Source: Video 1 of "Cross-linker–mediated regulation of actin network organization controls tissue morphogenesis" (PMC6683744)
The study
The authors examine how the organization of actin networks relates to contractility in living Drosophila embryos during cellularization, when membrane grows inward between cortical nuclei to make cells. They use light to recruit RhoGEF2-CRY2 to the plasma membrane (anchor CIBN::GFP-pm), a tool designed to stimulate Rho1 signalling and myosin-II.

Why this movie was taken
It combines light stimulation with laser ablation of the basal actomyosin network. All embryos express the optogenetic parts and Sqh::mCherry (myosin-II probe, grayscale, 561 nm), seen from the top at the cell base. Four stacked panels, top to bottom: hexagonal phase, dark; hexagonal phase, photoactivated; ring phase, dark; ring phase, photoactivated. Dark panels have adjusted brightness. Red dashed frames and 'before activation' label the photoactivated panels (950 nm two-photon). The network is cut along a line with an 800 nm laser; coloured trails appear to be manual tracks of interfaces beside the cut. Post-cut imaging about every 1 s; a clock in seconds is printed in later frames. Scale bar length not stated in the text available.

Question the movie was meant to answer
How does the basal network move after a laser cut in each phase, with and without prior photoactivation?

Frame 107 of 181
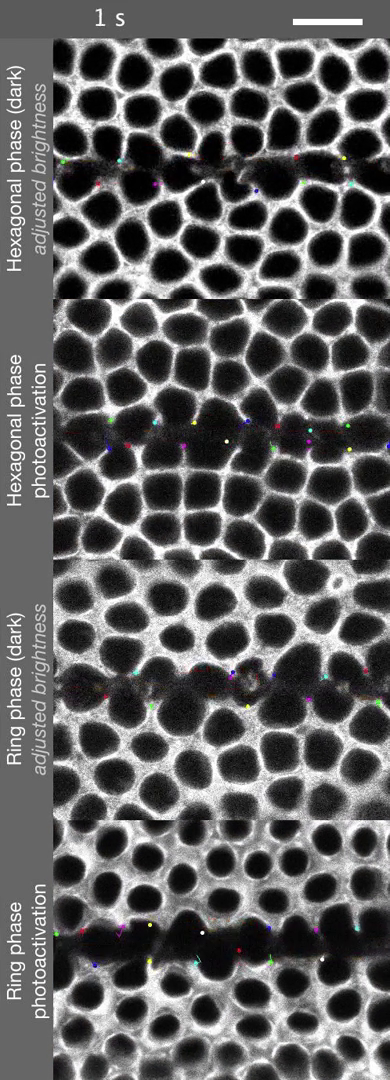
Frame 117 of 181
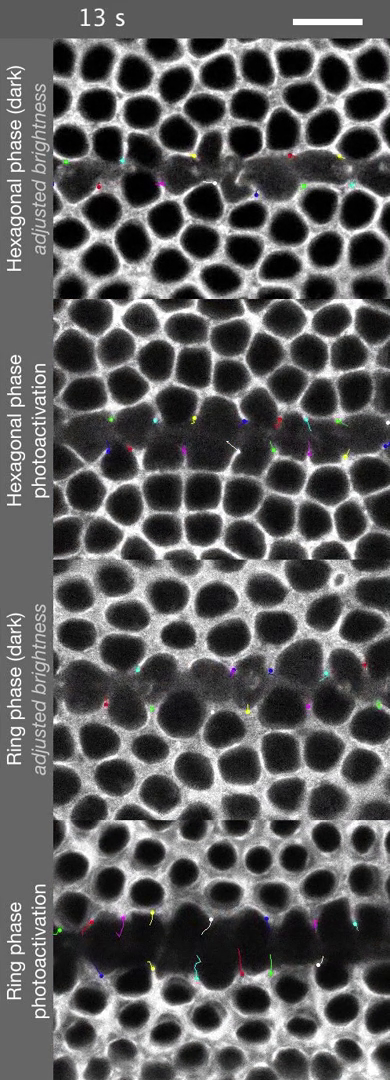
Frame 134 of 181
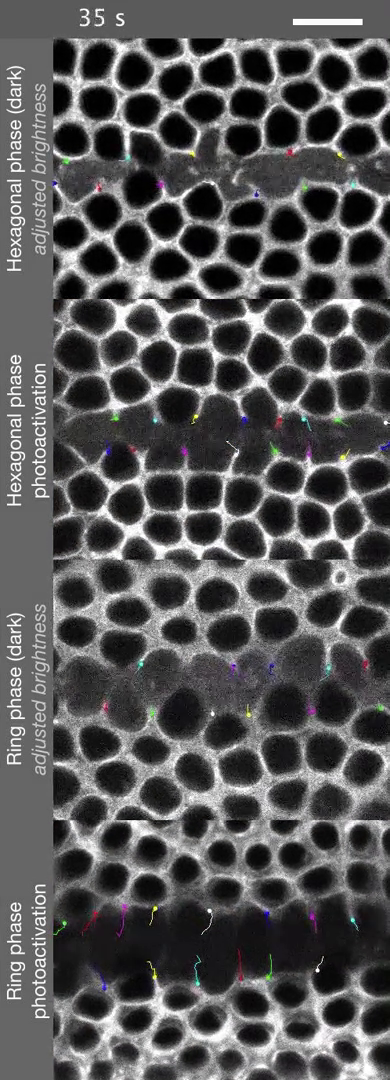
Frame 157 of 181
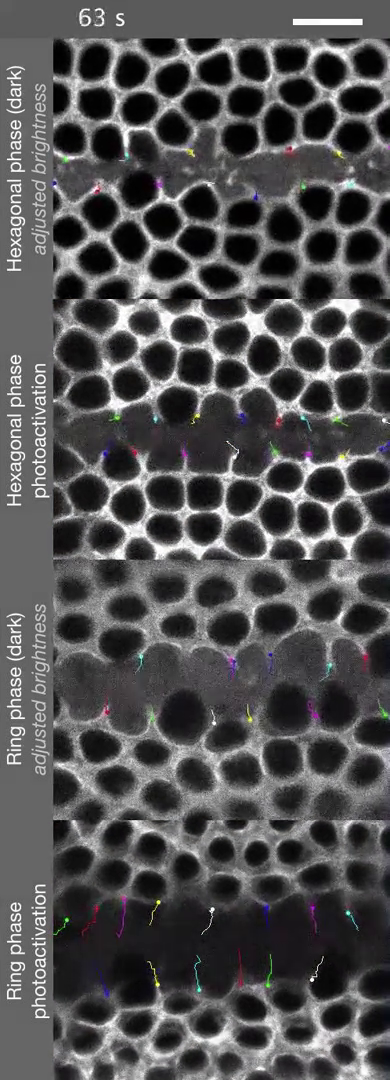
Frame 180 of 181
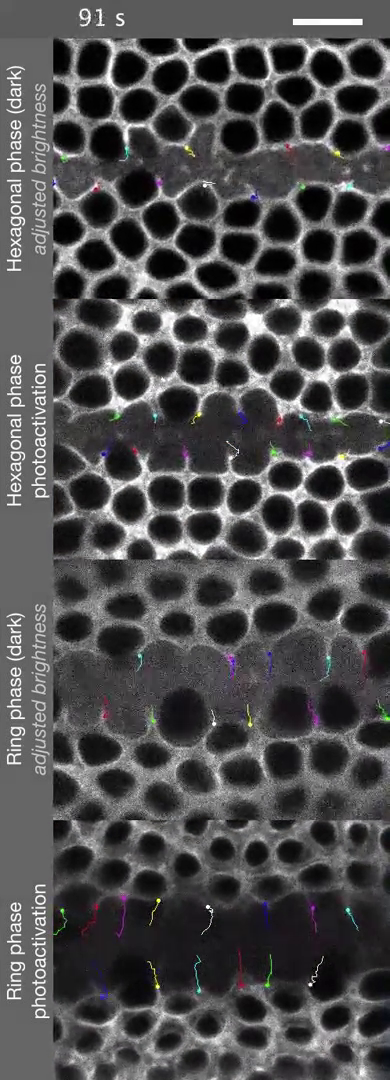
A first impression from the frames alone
A few cut-edge bases stay dark and swell while neighbours fill with diffuse myosin. Frames show: three bases beside the cut stay dark and round and grow by more than half in area by 92 s, while adjacent opened bases fill with diffuse Sqh::mCherry. Smaller dark round bodies also persist at the cut margins of other embryos, without clear enlargement of this size. Established: nuclei exclude cytoplasmic myosin, and cell bases are still open at this stage. Inference: the dark bases may keep a barrier to cytoplasm while their rings have relaxed, or a nucleus may have moved into the plane. In the first case, ring integrity and compartment sealing come apart, so a base can lose its constriction without losing its boundary.

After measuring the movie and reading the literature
Nuclei missed by the laser stay dark
When a laser slices the floor of forming fly-embryo cells, all 24 dark discs crossed by the drawn cut line fill with myosin signal, while 18 of 25 discs just outside it, most likely intact nuclei, stay dark, and in one embryo three of these widen by a third to a half as their myosin rim opens.

Untested at the outset: there is no nuclear or membrane marker and no depth series, so what the discs are, how others fill and why three widen are inferences.

What is seen: in the dark ring-phase embryo three discs at the lower cut edge stay dark for 92 s while struck neighbours turn grey. At half-maximum, two grow 57-58% and one 35%; two adjacent intact discs end 7-11% smaller. At a fixed threshold some intact discs also read 8-19% larger at 24 s, but the three read 55-79% larger. Late areas suffer from blur. The observation is partly confirmed: darkness 3 of 3, growth above half 2 of 3.

The interpretation needs turning round. The dark discs are not newly sealed; their neighbours changed. In Video 2 the openings are black from above while nuclei straddle the network, and turn grey once the network has passed below the nuclei, though rings persist. So darkness most likely marks a nucleus. Figure 1C places ring-phase rings near the lower end of nuclei, so how much nucleus lies in this plane is uncertain.

Which discs fill follows the laser. Across four embryos 24 of 24 discs crossed by the drawn line filled, against 7 of 25 not crossed (within-panel permutation p = 0.0002). Six of the seven lie within 4.5 pixels of the line; the seventh, at 19 pixels, is unresolved. Crossed discs also lost their rim, so hit and rim opening are confounded there. The useful group is 17 uncrossed discs with an opened rim: 11 stayed dark and 6 filled. Rim opening alone is therefore not sufficient, though it may contribute. Three struck discs kept or gained width while their interiors greyed, favouring leakage in place over a nucleus leaving the plane. Nuclear-membrane damage around laser wounds is already described in fly notum (PMC8476025); this would be a further case in a cellularizing embryo.

The widening, in one embryo, fits a nucleus spreading, bulging or descending once its rim opens. Swelling cannot be separated in one plane. Evidence against a general rule: hexagonal survivors range from 0.69 to 1.23, and the ring photoactivated discs give 1.08 and one unreliable 1.51.

The source paper uses these cuts for recoil only; Figure 2C and 2G show dark discs at cut margins without comment, and this embryo is only in the video. A sealed base remains unlikely (0.07). A nuclear marker with a z-stack would decide. If leakage is right, these cuts damage nuclei as well as the network.

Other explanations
1. Sealed base with relaxed ring (first reader's first option), 0.07. For: dark and rounded. Against: all openings are equally dark before the cut; Video 2 openings turn grey once past the nuclei although rings persist; fate follows the cut line.
2. A nucleus newly moves into the plane as the cause of darkness, 0.1. Against: discs are dark throughout. Descent may add to the growth: A and C become darker as they widen.
3. Rim opening, not a direct hit, decides filling, 0.15. For: all crossed discs are also opened, so the two are confounded there; 6/17 opened uncrossed discs fill. Against: 11/17 do not.
4. Grey neighbours lost their nucleus from the plane, 0.25. Against: outlines stay while cores grey. Needs a nuclear marker.
5. Focus drift or threshold as main cause of growth, 0.15. For: blur and +8-19% in some intact discs at fixed threshold. Against: A-C exceed these at every threshold.
6. True nuclear swelling, 0.12. One plane cannot tell it from shape change.

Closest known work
Nearest: PMC8476025 (opened). Pulsed-laser wounds in fly notum have a zone of nuclear-membrane damage beyond the lysis zone, read by mCherry.NLS escaping. Same: laser nuclear-membrane damage graded by distance in Drosophila. Left as new: the case of a cellularizing embryo with inward entry of a myosin reporter (nuclear leak inferred), and widening of 3 spared discs in one embryo.
PMC9617480 (opened): laser envelope rupture and protein exchange in mouse fibroblasts.
PMC11450824 (opened): fly nuclei fill ~84% of cell cross-section and deform; no laser term matched.
PMC4958320 (opened): UV ablation shows tension at the cellularization front; no spared or filled discs in the passages read.
PMC7529418 (opened): nuclear rupture in general, abstract passage only.
PMC9410708 (not opened): osmotic control of nuclear size, relevant to the swelling rival.
PMC6683744: source, opened.

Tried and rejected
The first fill score used distant discs as reference and failed in the ring photoactivated panel; a check used values copied by hand; a check recomputed everything automatically with the same counts. I earlier called the 19-px exception a readout error; the automatic score again counts it as filled, so it is kept in the 7/25. A check stopped part-way and was completed in a check. Fixed-threshold areas are not the main size measure because the bright rim biases them, but they are reported. Two hexagonal discs with largely intact rims rise late from about 1 to 10; not explained. Video 2 side-view ring tracking in the last frames is unreliable (frame 21). No micron values: the Video 1 scale bar length was not found.

